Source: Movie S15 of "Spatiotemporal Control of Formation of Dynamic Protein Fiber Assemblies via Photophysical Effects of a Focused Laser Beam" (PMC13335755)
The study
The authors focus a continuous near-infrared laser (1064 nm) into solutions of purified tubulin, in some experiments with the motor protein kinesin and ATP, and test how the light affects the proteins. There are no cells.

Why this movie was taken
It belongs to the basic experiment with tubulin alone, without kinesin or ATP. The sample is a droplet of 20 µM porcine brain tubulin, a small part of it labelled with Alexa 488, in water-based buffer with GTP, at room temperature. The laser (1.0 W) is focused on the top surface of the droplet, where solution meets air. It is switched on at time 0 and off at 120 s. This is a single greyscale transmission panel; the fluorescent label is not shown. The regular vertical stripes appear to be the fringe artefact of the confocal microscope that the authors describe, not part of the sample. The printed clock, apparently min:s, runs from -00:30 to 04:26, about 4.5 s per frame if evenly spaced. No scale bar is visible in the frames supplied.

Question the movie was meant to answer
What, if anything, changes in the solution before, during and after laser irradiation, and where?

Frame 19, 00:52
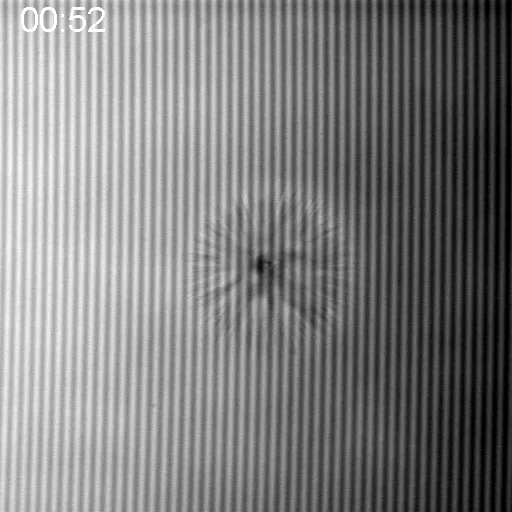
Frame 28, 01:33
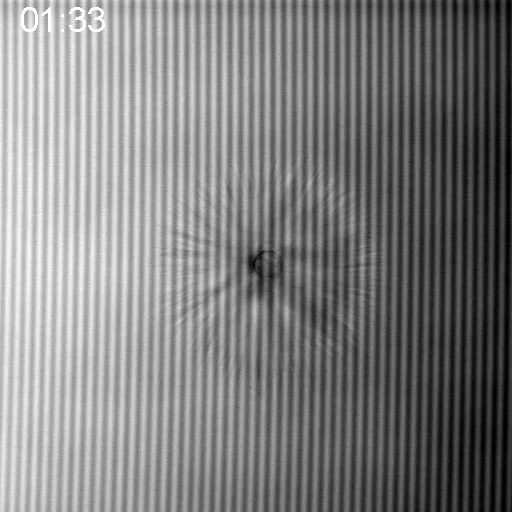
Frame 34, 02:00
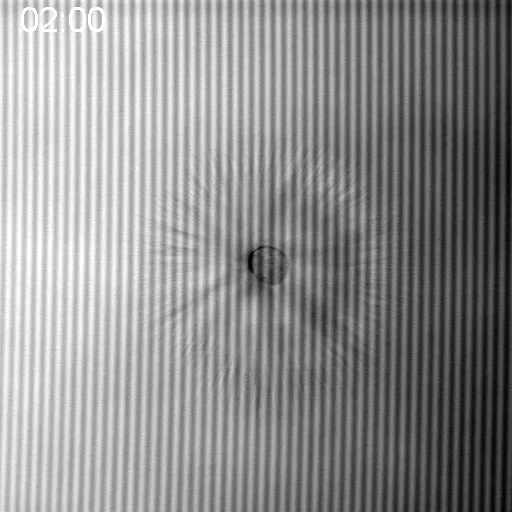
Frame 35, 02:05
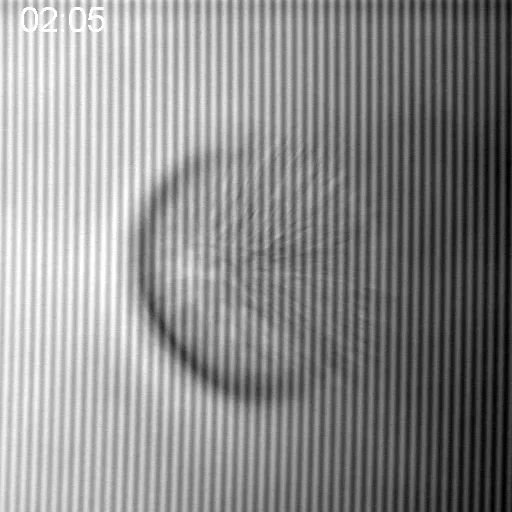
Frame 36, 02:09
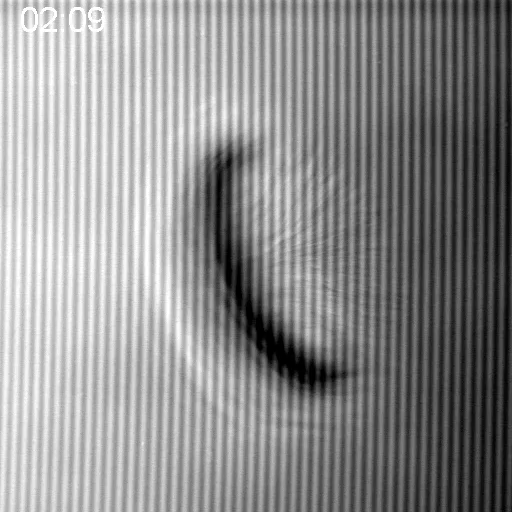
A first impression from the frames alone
A second, sharply outlined round body appears about a minute late and grows inside the assembly. Frames: the dark centre opens between about 01:01 and 01:19 into a thin-edged near-circle that enlarges until 02:00. It has mottled contents and a darker crescent on one side that moves outward with its edge. Its smooth outline contrasts with the radial spokes around it. Notes: fluorescence there is only about 1.1 times its surroundings. Inference: the delay suggests a threshold, such as a thinned or deformed surface, a vapour or gas bubble, or a phase-separated or heat-altered zone. The mottled interior is not what an empty clean bubble would be expected to show, although overlying film could supply it.

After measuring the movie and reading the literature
A round spot opens at the laser focus
In one recording, about a minute after a laser starts building a star-shaped tubulin patch, a sharply outlined disc emerges from its dark centre and grows to about 10 micrometres; its tubulin label is only about a tenth brighter than its surroundings, and what the disc is has not been tested.

First the limits. This is one event in one run. None of the tests that would identify the disc (depth section, power series, heating without tubulin, a second run) can be done with the files, and no independent movie among the five opened repeats it.

Within that run the observation is sound. When the laser is focused on the top of the droplet a spoked tubulin patch grows, and inside it a thin-edged disc opens at the focus. It is visible in the raw frames, after stripe removal and in the authors' own filtered movie of the same run. The rim grows from 7 to 18 pixels in radius between 66 and 120 s about a fixed centre, and in all ten frames from 79 s on at least 93% of the outline is detected. The final diameter is about 10 micrometres (scale).

"A minute late" applies only to the sharp outline. A dark core is there at 11 s and deepens steadily before the disc opens, and the extrapolated onset is 31 or 60 s depending on growth law. A threshold is not shown.

The paired fluorescence movie is informative, and it corrected me. I first read it as having no edge. Tested against off-centre controls, the label is 5 to 8% higher just inside the rim than just outside in ten of ten late frames, and the steepest label step lies within two pixels of the rim in eight of eight frames from 88 s. An injected 10% loss would have been detected, so a label hole in that slice, as an in-plane gas bubble would give, is disfavoured. Against a tight link, the label edge is blurred, one frame misses badly, and similar central excess exists before the disc.

Two causes remain nearly level, both inferred: a heat-altered or denser protein core (about 35%), which fits the early dark core and the authors' remark on denaturation, and a change in surface shape such as a bulging or separating film (about 33%). A liquid droplet, a bubble and a thermal lens are less likely. The disc is not seen in the first frame after the laser stops, but the sheet tilts out of focus, so this decides little. The 0.2 micromolar run has a smaller, label-poor core, and printed Fig. S2 a dark central dot; these differ in sign and speak against assuming a general behaviour.

Fig. 1a pictures the disc without comment, and Figs 2, S1 and S4 add nothing on it. The nearest opened outside paper makes droplets of similar size by laser heating of polymers. What is new is a measured time course of one unexplained, unremarked detail.

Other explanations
1. Change of surface shape: the film bulges, thins, dries or separates from the air side and a rim (meniscus) spreads, about 33%. For: sharp rim with one-sided crescent, sheet-like texture inside, no longer visible on release; a bulge could put slightly more label in the optical slice. Against: drying should be limited in the sealed chamber; thinning alone should lower the label, which rises; no depth data.

2. Protein-rich liquid droplet, about 12%. For: round, smooth, growing, slight label gain. Against: gain is small for a dense phase; no droplet seen later, whereas laser-made dextran droplets in PMC11871339 last two days (different mixture).

3. Gas or vapour bubble, about 10%. For: sharp rim; r^2 linear in time. Against: an injected 10% label loss would have moved the edge ratio to 0.96-0.98, and the measured value is 1.05-1.075, so no label hole in that slice; a spherical air bubble should have a broad dark margin (established optics); the buffer contains an oxygen scavenger, which weakens a dissolved-oxygen source. A bubble above or below the slice is not excluded.

4. Pure thermal lens or focus image, about 5%. Against: heat spreads over 10 um in about a millisecond (established physics), while the rim grows for a minute.

5. Stripe, compression or display artefact, under 1%. Remainder, about 4%: something else.

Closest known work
PMC13335755 (source, opened): the same disc is in Fig. 1a and Movies S1/S15, unanalysed; the authors already propose partial denaturation at the focus.
PMC11871339 (opened, passages): a focused 1064 nm laser makes dextran-rich droplets, initially 6-12 um, by local heating. Same: focus-made round body of similar size. Differs: dextran/PEG, 30 mW on an absorbing coating, no protein aster, droplets last over 48 h.
Not opened, abstract openings only: PMC5054428 (laser-driven Marangoni flow and gas bubbles), PMC13261097 (ionic-liquid droplet under trapping), PMC6804570 (light-driven thin-film deformation), PMC7147791 (radial microtubules in evaporating droplets).
Left as new: the measured time course of a disc inside one laser-made microtubule patch, and its faint label excess. Searches were few and limited to open papers.

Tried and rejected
My first draft claimed no label edge, from 4 px radial averages. A proper edge test with off-centre controls and injected steps showed a small positive one, so that claim, and the ranking built on it, is withdrawn. Dividing by the pre-laser mean failed to remove stripes. A first circle search locked onto the crescent. Thresholded dark area merges disc and shadow and was used only for the early core. Stripe phase shows no clear jump, uninformative if stripes do not arise in the sample. Frame 34 of S2 has a brightness step below the disc, perhaps the laser shutting off mid-scan, so it cannot show that the disc outlives the laser. Field-wide brightness changes up to about 17% in frames 31-35 do not make the rim.

